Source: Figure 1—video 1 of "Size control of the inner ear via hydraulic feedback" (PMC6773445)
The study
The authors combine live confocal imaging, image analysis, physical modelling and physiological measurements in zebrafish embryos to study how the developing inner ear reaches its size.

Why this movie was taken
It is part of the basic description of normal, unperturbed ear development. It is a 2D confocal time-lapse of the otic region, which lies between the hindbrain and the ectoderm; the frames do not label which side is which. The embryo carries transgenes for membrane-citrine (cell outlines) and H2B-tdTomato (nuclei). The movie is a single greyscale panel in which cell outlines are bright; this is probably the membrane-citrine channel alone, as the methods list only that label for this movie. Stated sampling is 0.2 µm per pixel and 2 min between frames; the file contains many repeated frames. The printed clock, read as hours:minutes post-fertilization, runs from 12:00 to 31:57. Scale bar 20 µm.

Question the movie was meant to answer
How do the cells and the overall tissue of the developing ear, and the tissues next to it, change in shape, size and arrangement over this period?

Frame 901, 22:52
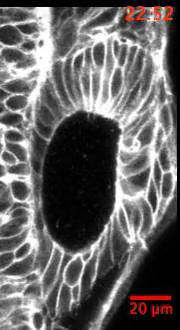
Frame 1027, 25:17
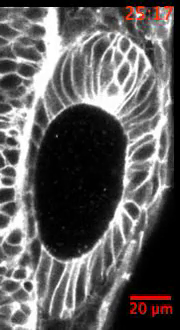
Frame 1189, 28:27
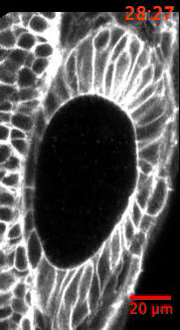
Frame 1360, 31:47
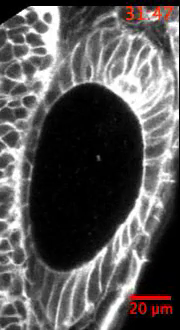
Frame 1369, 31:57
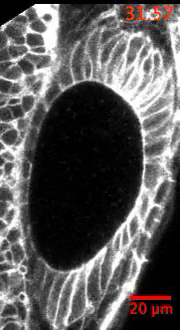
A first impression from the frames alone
The smooth lumen briefly becomes angular, with corners at rounded cells, while its growth pauses. Seen: the lumen is a smooth oval at 28:57. At 29:42 it has two corners joined by a nearly flat facet, and each corner lies at a rounded cell touching the lumen. By 31:12 it is smooth again. The notes place the stall in sectional growth at the same time. Known: earlier work on this organ proposed that mitotic rounding pulls the luminal surface outward and shapes the early lumen. Inference: a cavity under steady pressure should stay smooth, so this may be a brief loss of pressure (for example a leak at dividing cells, then refilling), or rounded cells pulling locally on a slack wall. Either would mean that pressure and wall tension fluctuate during normal growth. A tilt of the plane is the main alternative.

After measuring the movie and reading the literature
Ear cavity briefly cornered beside two dividing cells
In one zebrafish embryo the smooth wall of the growing ear cavity briefly formed two corners exactly beside two cells that were rounding up, but most other rounding cells left no such mark, so dividing cells are a likely, unproven cause and a pressure leak has no support.

What was not established comes first. I could not test blindly whether corners in this lumen follow mitosis, and the movie is one slice without volume, pressure or a dye. Of 12 rounding sites that I listed by eye, 4 sharpen beyond the 95th percentile of event-free positions, but three of these were chosen because they were cornered. Of the remaining 9, one does, which is what chance would give. So rounding is not sufficient, and as a general cause it is unproven.

The episode itself is real. By 28:57 the cavity is a smooth oval. At 29:42 the outline at the top apex turns 47.8 degrees, against 27-36 before and 33-36 within ten to thirty minutes afterwards; the ectoderm-side corner reaches 33 for one picture, against 19-28. The top corner exceeds the 99th percentile, the side corner only the 95th. Both places carried a weak corner already.

The corners lie at two cells that are rounding. The top cell swells, rounds, and is two-lobed five minutes later as its corner falls; the side cell is hook-outlined at the peak. Corners moved outward by 1-2.4 um under all four ways of removing drift, the facet by less; afterwards the facet moved outward relative to the corners in all four, although its absolute motion depends on the method. A deflating cavity should not begin with its corners moving outward, and the medial wall did not thicken, whereas puncture thickens the epithelium in the paper. That is evidence against a leak, not proof.

The pause is also seen: area was flat for about 30 minutes, the slowest stretch of the series. But other slow stretches occur and a plane jump alone changes area by 4%, so volume need not have stalled.

In a second embryo one of three rounding sites that I looked at shows a peaked lumen, 54 to 69 to 52 degrees. After allowing for lumen size its excess is 10.5 degrees, barely above the largest value outside the event, 10.1; another rim cell changed turning by about 5 degrees and the third had little visible effect. Growth slowed during that peak and stalled only after the wall had smoothed.

I accept the observation, think local deformation by rounding cells the most likely cause (about 60%) above standing regional corners and tilt, and find no support for a leak. The idea that mitotic rounding shapes this lumen is already in print (Hoijman 2015, not opened); the source paper calls neighbour stretching perhaps short lived and does not plot these corners.

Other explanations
1) Standing regional corners at the pole/lateral boundary, drifting in sharpness, with the rounding cells coincidental: about 20%. For: corners exist there beforehand; the sharpest in the movie (75.8 deg, 883) sits at that boundary and persists long after; rounded cells are near it at 877-892, so it is not a clean mitosis-free case. Against: rise and fall in 5-20 min at two cells at once. 2) Tilt or drift of the plane: about 10% for the corners; about 60% as the main cause of the area pause (inference). For: the far pole shifts, absolute displacements depend on the registration, plane jumps occur. Against: adjacent-frame correlation 0.93-0.96 during the episode (median 0.95). 3) Transient pressure loss: about 5-10%. For: the area pause, lowest rate in the series. Against: area fell at most 0.6%; corners moved outward; the medial wall-plus-gap measure went from about 12 to 10.5 px, whereas the paper reports thickening after puncture, though that measure is crude. A small dip is not excluded. 4) Segmentation noise: excluded for the top corner, which is visible in raw frames; it does affect 1222 and 1309-1318.

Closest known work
Nearest paper opened: PMC6773445 (source): same organ and movie; treats rounding as shaped by pressure and neighbour stretching as short lived; does not measure the lumen outline at divisions. What is left as new is only the timing and size of one two-corner episode. Nearest in idea: Hoijman et al. 2015, Nat Commun 6:7355, 'Mitotic cell rounding and epithelial thinning regulate lumen growth and shape': not found by search, not opened; known through PMC6773445 and the reference list of PMC13571819 (opened), so I cannot exclude that it already shows such corners. PMC12148018 (opened at passages): divisions shape Kupffer's vesicle; no transient corners in the passages read. Abstracts only: PMC8460836 (MDCK lumen shape not dominated by pressure); PMC11744050 (alpha-catenin resists apical rounding and barrier leak in mitosis).

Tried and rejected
Global-threshold curvature was noisy; replaced. Whole-outline maximum curvature is dominated by standing corners. My first displacement estimate was uncorrected for drift; redone with four registrations, which made the sizes smaller and the absolute facet catch-up uncertain. My first statement that the second embryo grows steadily through the event was too strong: growth fell from 43 to 16 and 21 %/h at and after the peak, and to -0.2 %/h at frames 2093-2145 after the peak had smoothed. Puncture-movie area jumps with the slice; myosin movie has no outlines to pair with mitoses.

